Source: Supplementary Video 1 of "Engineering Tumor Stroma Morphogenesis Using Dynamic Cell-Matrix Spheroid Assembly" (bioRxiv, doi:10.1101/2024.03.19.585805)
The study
The authors culture colorectal cancer cell lines in ultra-low attachment, round-bottom 96-well plates, with or without small amounts of extracellular matrix (ECM) material such as decellularised pig small intestine submucosa, type I collagen or Matrigel. They ask how added matrix affects the cultures.

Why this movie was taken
It is the no-ECM control for the mouse colorectal cancer line MC38. One well is seen in what appears to be transmitted light (greyscale, no fluorescent marker), in a single panel. About 2,500 cells in 100 µl of medium were the usual seeding. Imaging with a 10x objective at 37°C and 5% CO2 began within about 5 min of plating, with images stated to be taken every 15 min and pauses for feeding. The file covers days 0 to 3, but its 192 frames do not match 15-min spacing over three full days, so the exact time per frame is uncertain. No clock or scale bar is visible in the frames supplied.

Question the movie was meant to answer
Without added matrix, how do the position and arrangement of MC38 cells in the well change over the first days, and when?

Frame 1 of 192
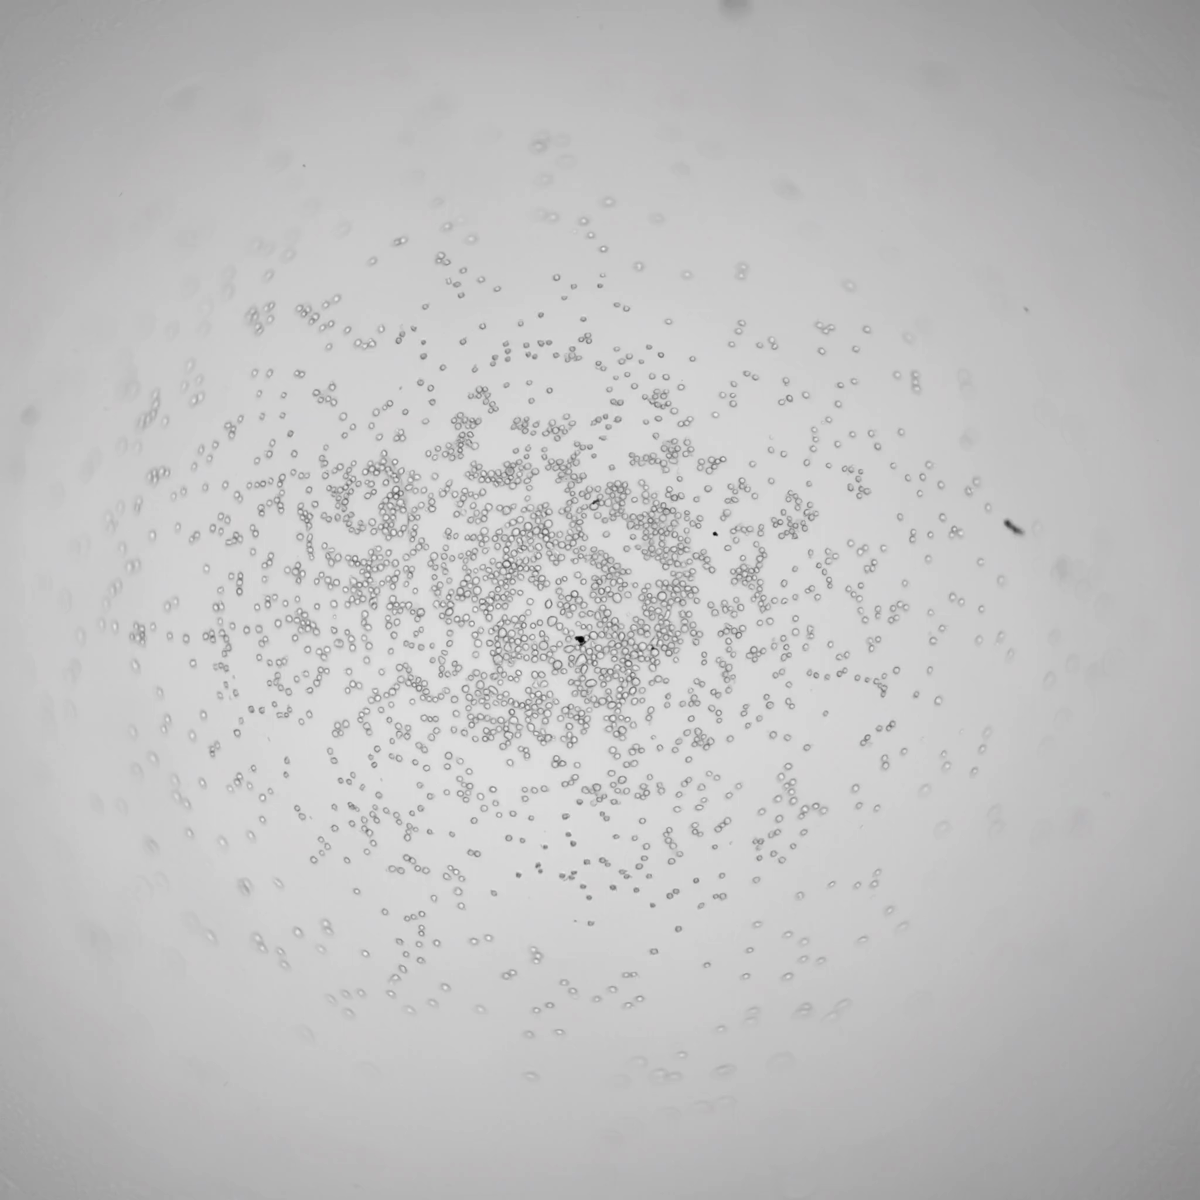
MC38 mouse colon carcinoma cells have just been released as a suspension into a round-bottomed well whose ultra-low attachment surface denies their integrins a foothold. Unable to spread or crawl normally on the plastic, the cells can be carried down the curved wall by gravity and brought into contact. In other spheroid cultures, matrix fibres bound by integrins first tether neighbouring cells, cadherins then strengthen their junctions, and actomyosin contraction rounds the aggregate into a compact body. With no matrix added here, MC38 cells must rely on their own adhesion molecules, whatever matrix they secrete and any adhesive proteins from serum, if present. The experiment asks whether that is enough to reorganise them, and when.

At this point the cells are still a loose, settled population. Nearly all are round with separate, crisp outlines, as expected of recently detached cells whose cortical tension is not opposed by spreading. They are densest near the well bottom and sparser outward, with blurred cells probably lying higher on the sloping wall. Many sit in small, irregular, single-layered patches with open gaps, but their boundaries have not merged, so these contacts probably reflect settling and chance collision more than firm adhesion. A few cells are noticeably larger, possibly nearing division or polyploid.

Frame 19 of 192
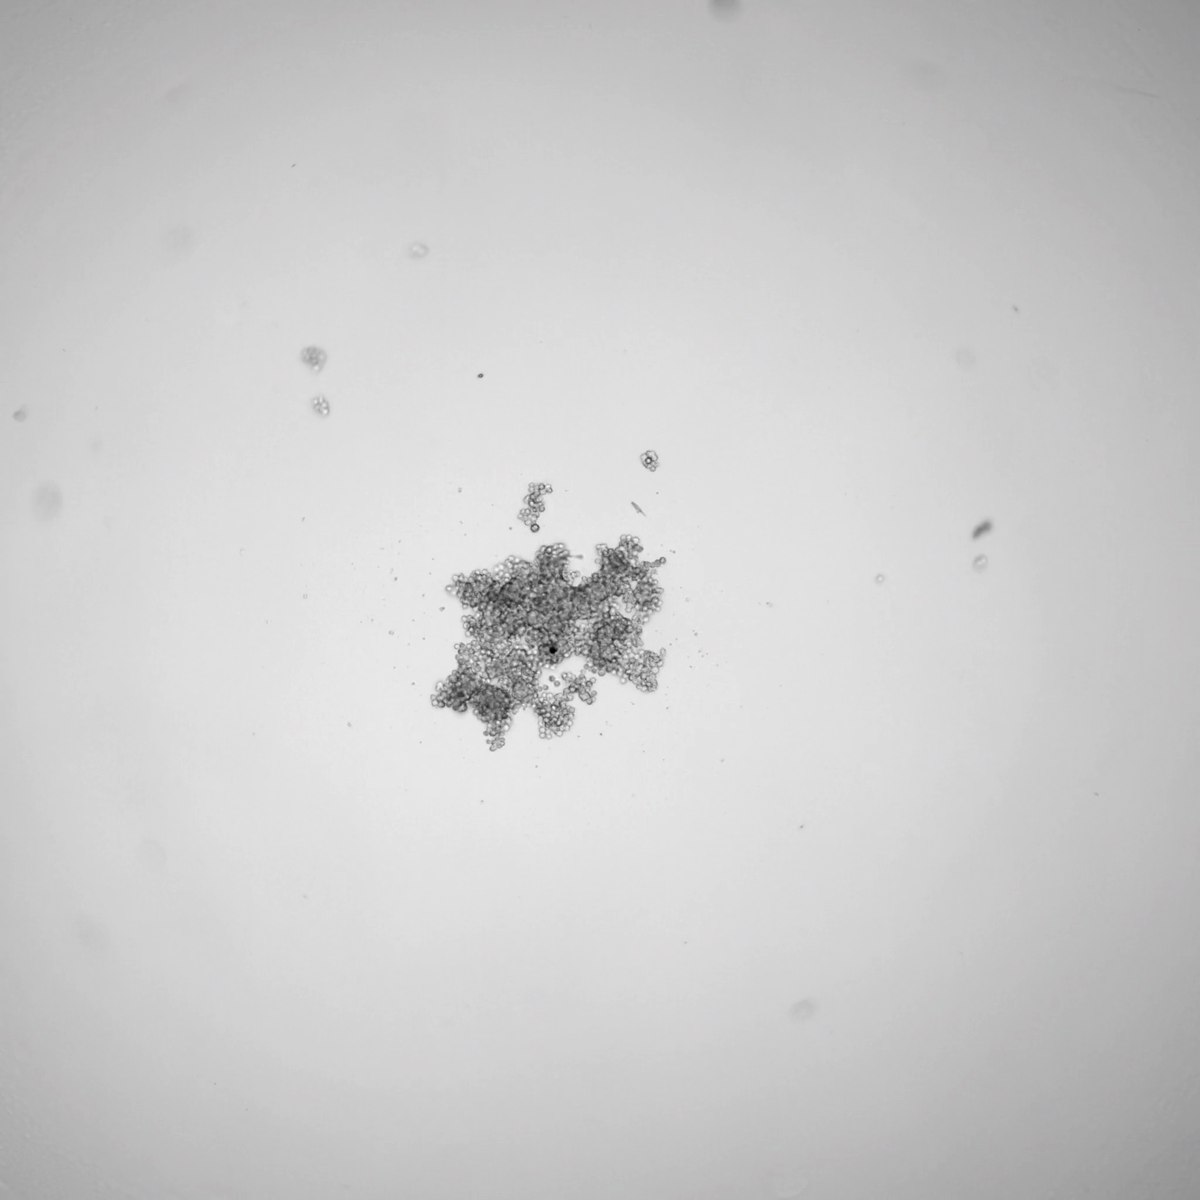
The MC38 cells have gone from settling to pulling on one another. Gravity probably did the first step, and quickly: most cells were already packed at the well bottom by frame 2, and by frame 4 the stragglers had arrived to leave a nearly round sheet, mostly one cell thick. The sheet had shrunk by roughly a tenth by frame 6, and from frame 7 the cells drew together locally, opening gaps and turning it into a lacy network by frames 10–13. Settling alone would not open holes in a packed layer, so the cells now grip each other more strongly than the plastic, probably through their own adhesion molecules and actomyosin pulling.

By frame 19 the network covers about 40% of the frame 4 sheet's area, and its darker patches suggest cells piling into several layers. Cohesion is still patchy: a side arm broke off at frame 13 and was no longer free at frame 16, an upper arm has broken off, and a lower lobe that had nearly separated at frame 16 lies against the main mass again. Round cells remain distinct at the ragged margin, so contacts have not yet matured into a smooth, compact spheroid.

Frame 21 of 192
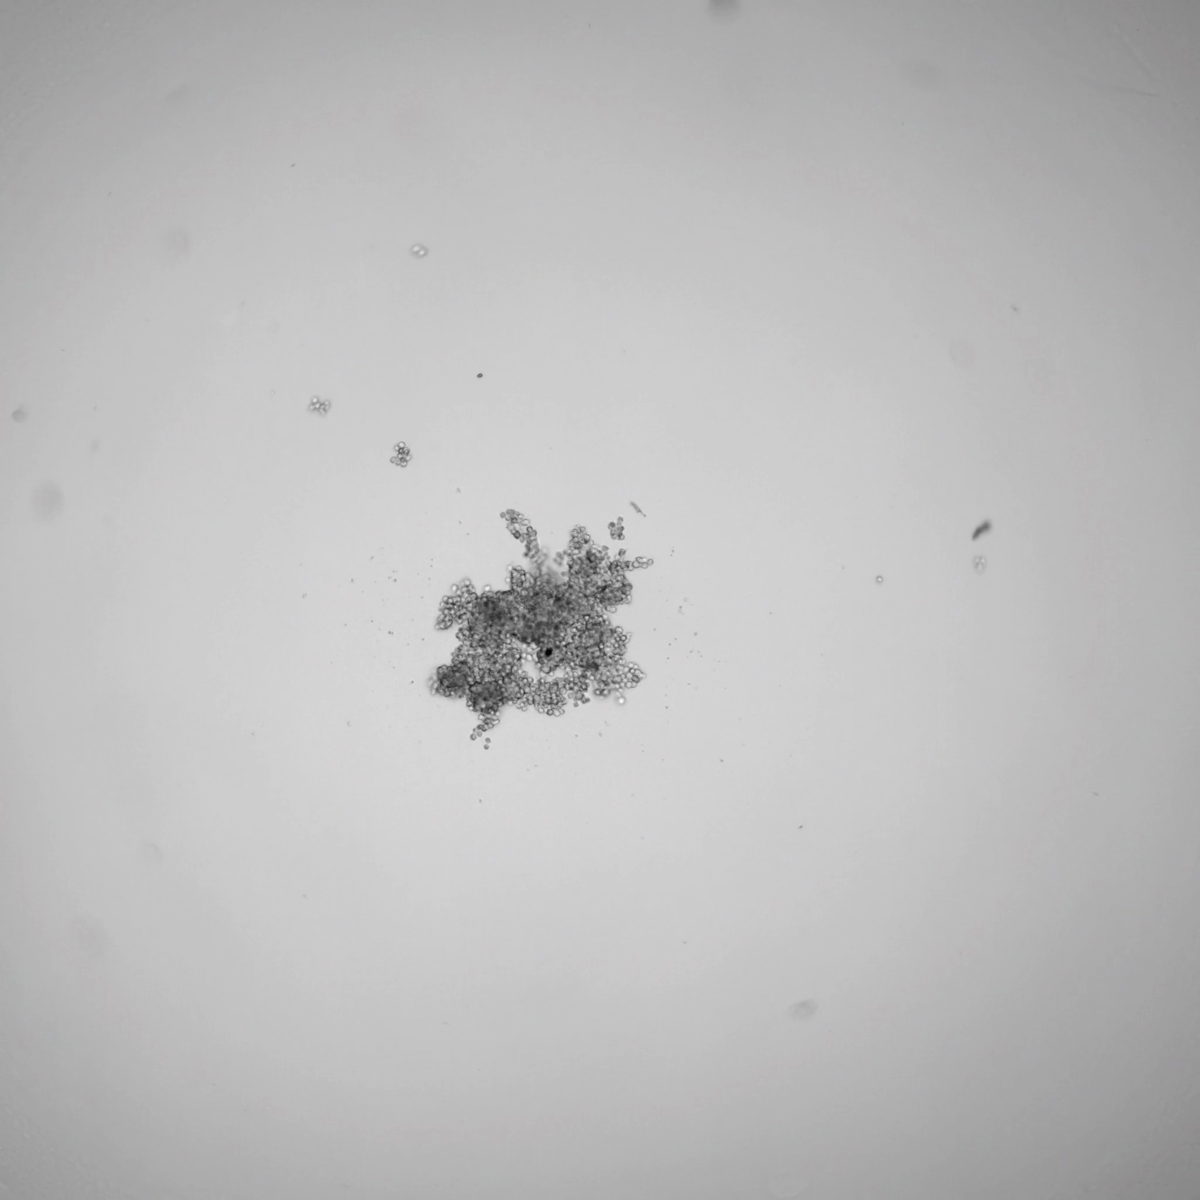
The MC38 cells are consolidating by two routes: outlying clusters are arriving while the main mass tightens. The broken-off upper arm has moved back until its inner end appears to touch the mass, so that split was temporary. Small clusters higher in the well also move inward, some sharpening as they go, which fits sliding down the curved wall under gravity; with no visible link to the mass, they are unlikely to be pulled in by it.

Within the mass, the lower lobe has swung against its neighbours, nearly enclosing the former open bay as a shrinking gap, and the far flank has drawn inward. Actomyosin tension passed through cell–cell contacts would explain this. The upper centre is darker and partly blurred, suggesting that cells are being heaped out of the single layer. Compaction remains incomplete: individual round cells stay distinct, thin arms still protrude, and a couple of cells have come loose from the lower tail, so adhesion there is probably weak.

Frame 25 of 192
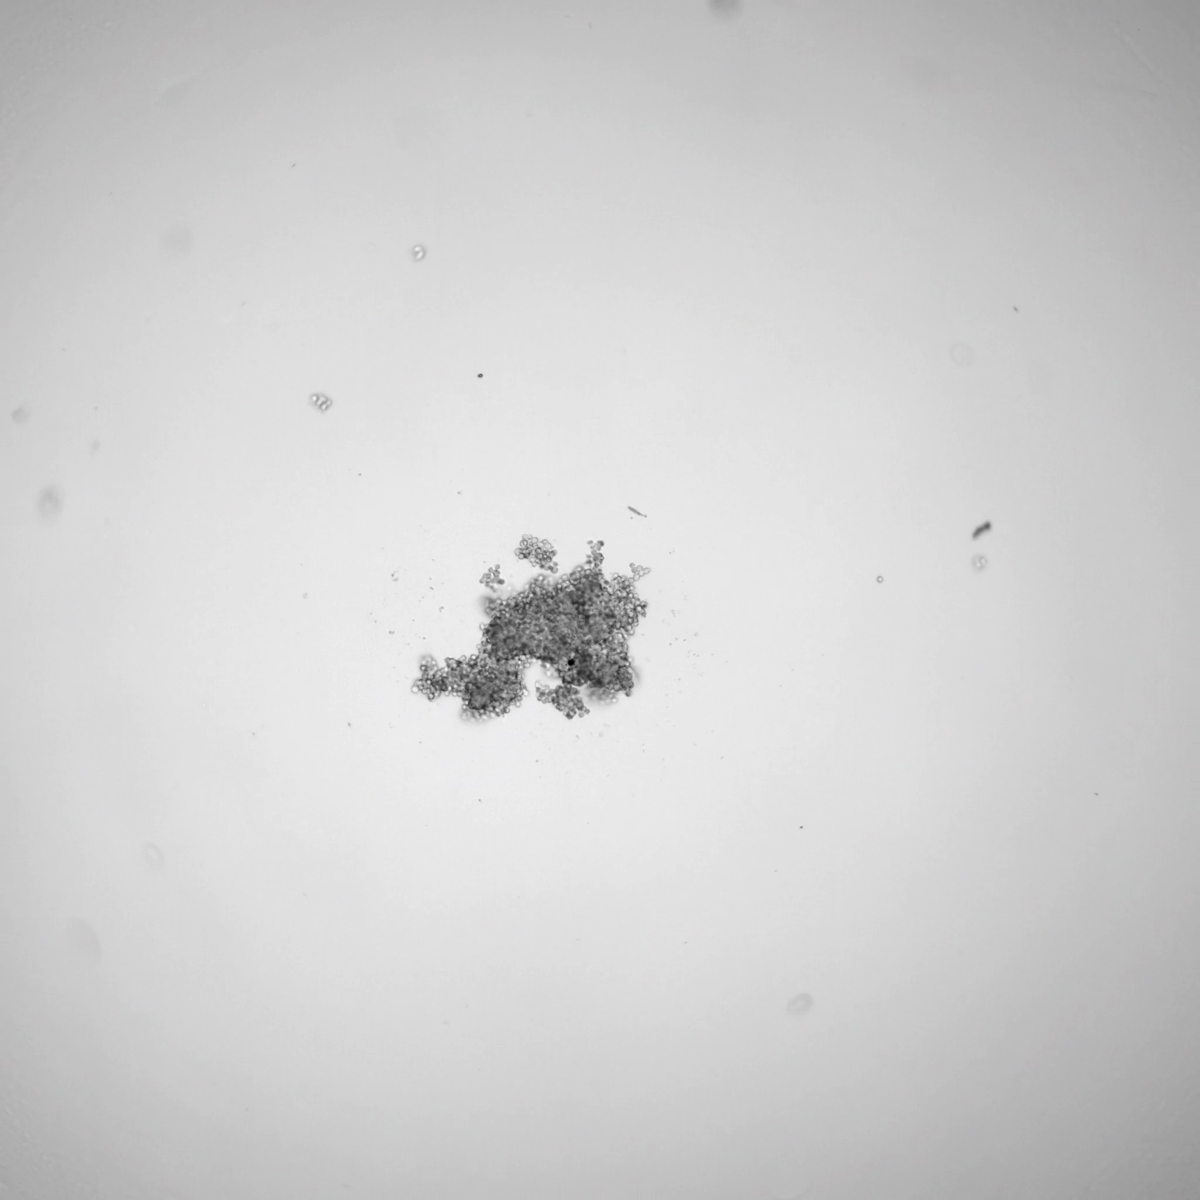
The MC38 aggregate is thickening its core while its weaker joints give way. The nearly closed ring broke first, by frame 22, as the lower lobe parted from the cells below and reopened the bay. The gap I called shrinking at frame 21 therefore did not seal, and the upper arm's apparent reattachment did not hold.

The upper body has since drawn into a denser block, with a more even outline on its upper flank. Its darker interior and the blurred rims of the lower lobes suggest cells folding or piling out of one plane. Probably actomyosin tension is pulling cells toward the best-connected regions and overloading narrow bridges with few contacts; drift or tumbling of loosely held parts could also contribute.

One outlying cluster left its place by frame 22, probably joining the small groups above the mass. These came close, then stood apart again by frame 25, so contact alone does not yet secure lasting adhesion.

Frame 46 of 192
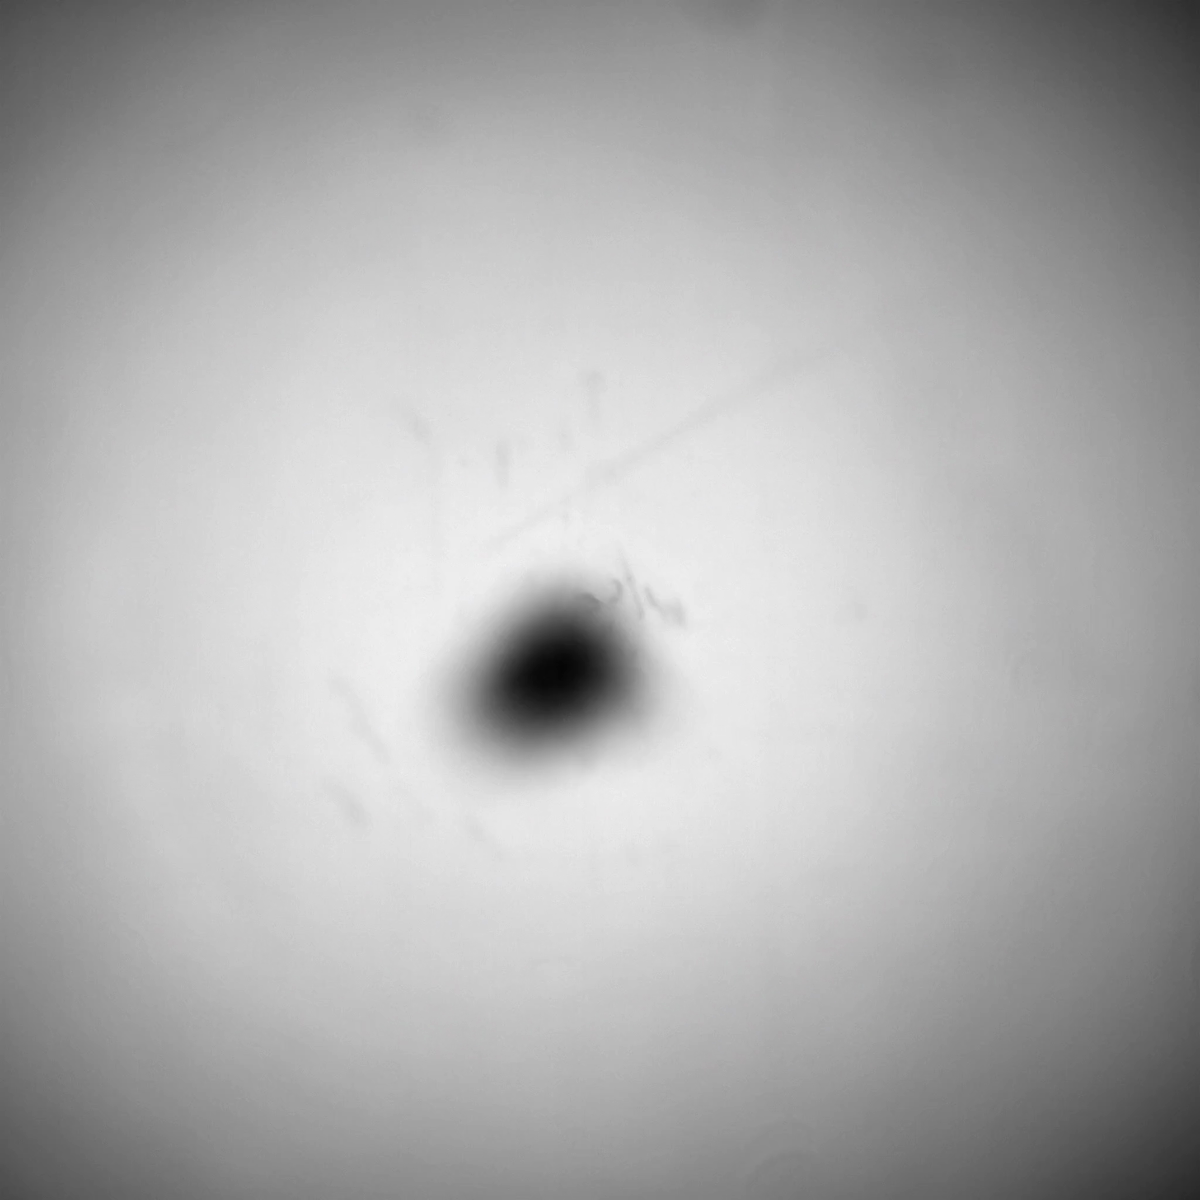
The MC38 cells have turned most of their fragile contacts into lasting ones, and the aggregate is now contracting toward one body. The small groups above the mass joined it by frame 29 and were absorbed into its upper edge by frame 32. The reopened bay filled by frame 35, as the lobes either side drew together and took in the loose cells between them, so the break at frame 25 was only a setback. By frame 39 the upper body was rounder and darker, with a smoother edge, while the tail stayed looser; by frame 43 the tail was thicker and more compact. Strengthening cell–cell adhesion plus actomyosin tension probably explains this, since settling alone would not smooth and thicken the mass.

One corner went the other way. The blurred lower corner opposite the tail spread between frames 34 and 38 into a thin, lacy fan of separate round cells, still attached at frame 45. Either its weak junctions loosened or a raised fold tipped down into view. Further small clusters settled on the upper flank from about frame 36 and had largely merged by frame 43.

At frame 46 focus is lost for a single frame, so the dark, smooth oval shows only that a dense mass persists, not a sudden compaction.

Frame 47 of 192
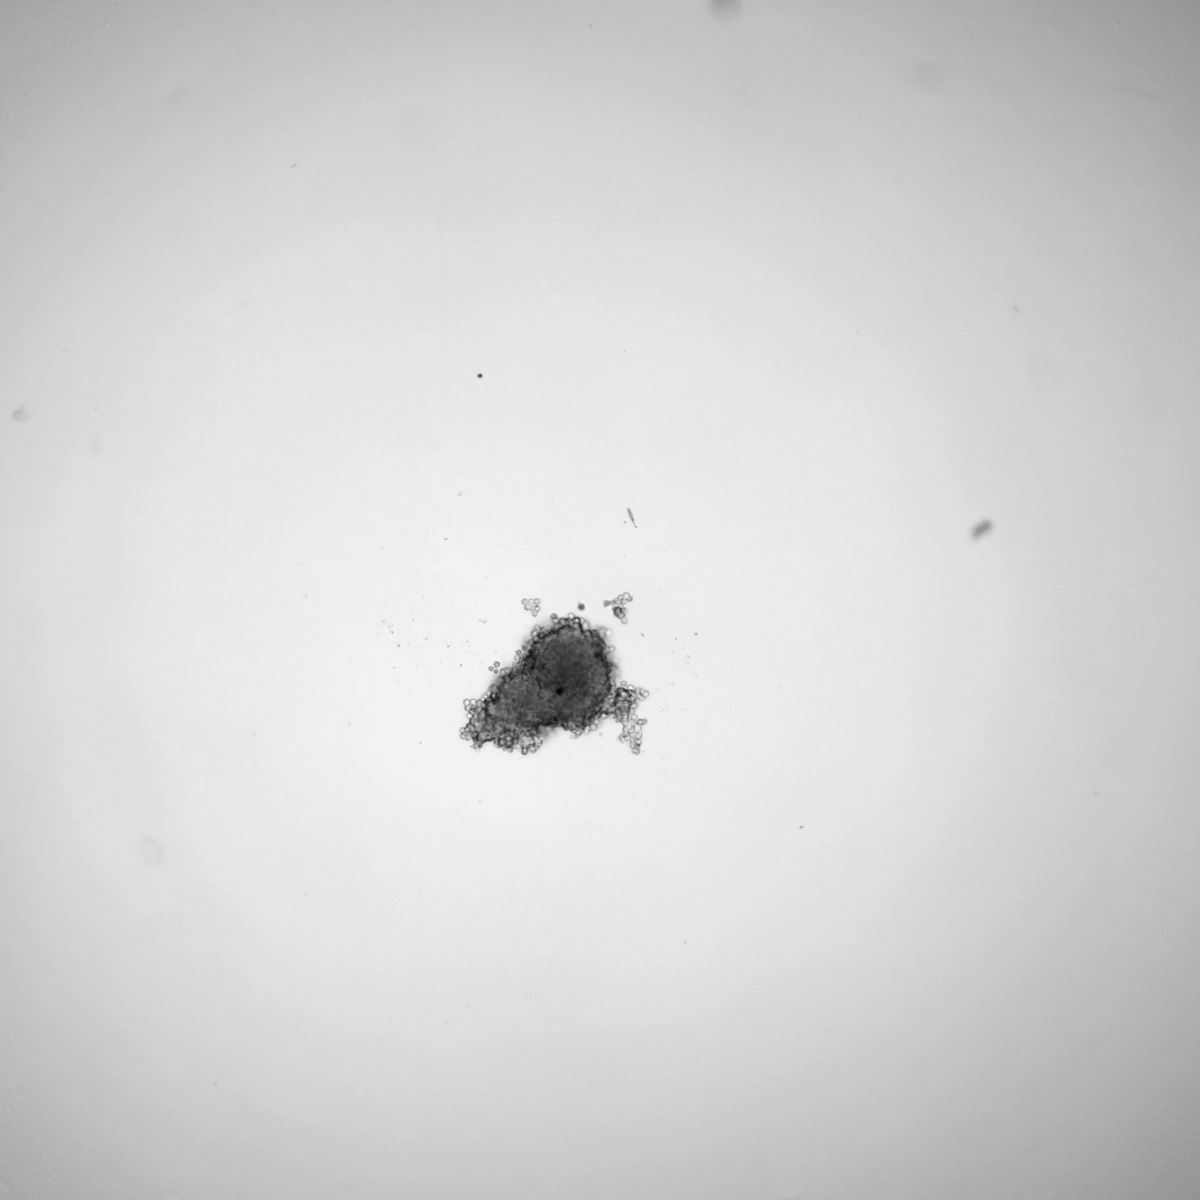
The MC38 cells have built a cohesive body that is only part-way to a spheroid. With focus back, the frame 46 oval proves to have hidden a two-part aggregate, so the apparent change between frames is optical and not a burst of remodelling. In the rounded upper body, individual outlines are largely lost in a dark, thick interior, as expected where cells are stacked and pressed together. The tail has fused broadly with it but tapers into separate, round cells, and the lacy, thin cluster still hangs from the opposite flank.

Cells with many neighbours can probably share actomyosin tension and tighten their junctions, while those at the margin have too few contacts to be drawn in; some may also be weakly adhesive or dying. Two small clusters sit just above the mass with clear gaps. One was already free at frames 43–45, so it had not joined. The other lay against the upper edge at frames 44–45 and now stands clear, so a contact at the margin can still be lost within a frame or two.

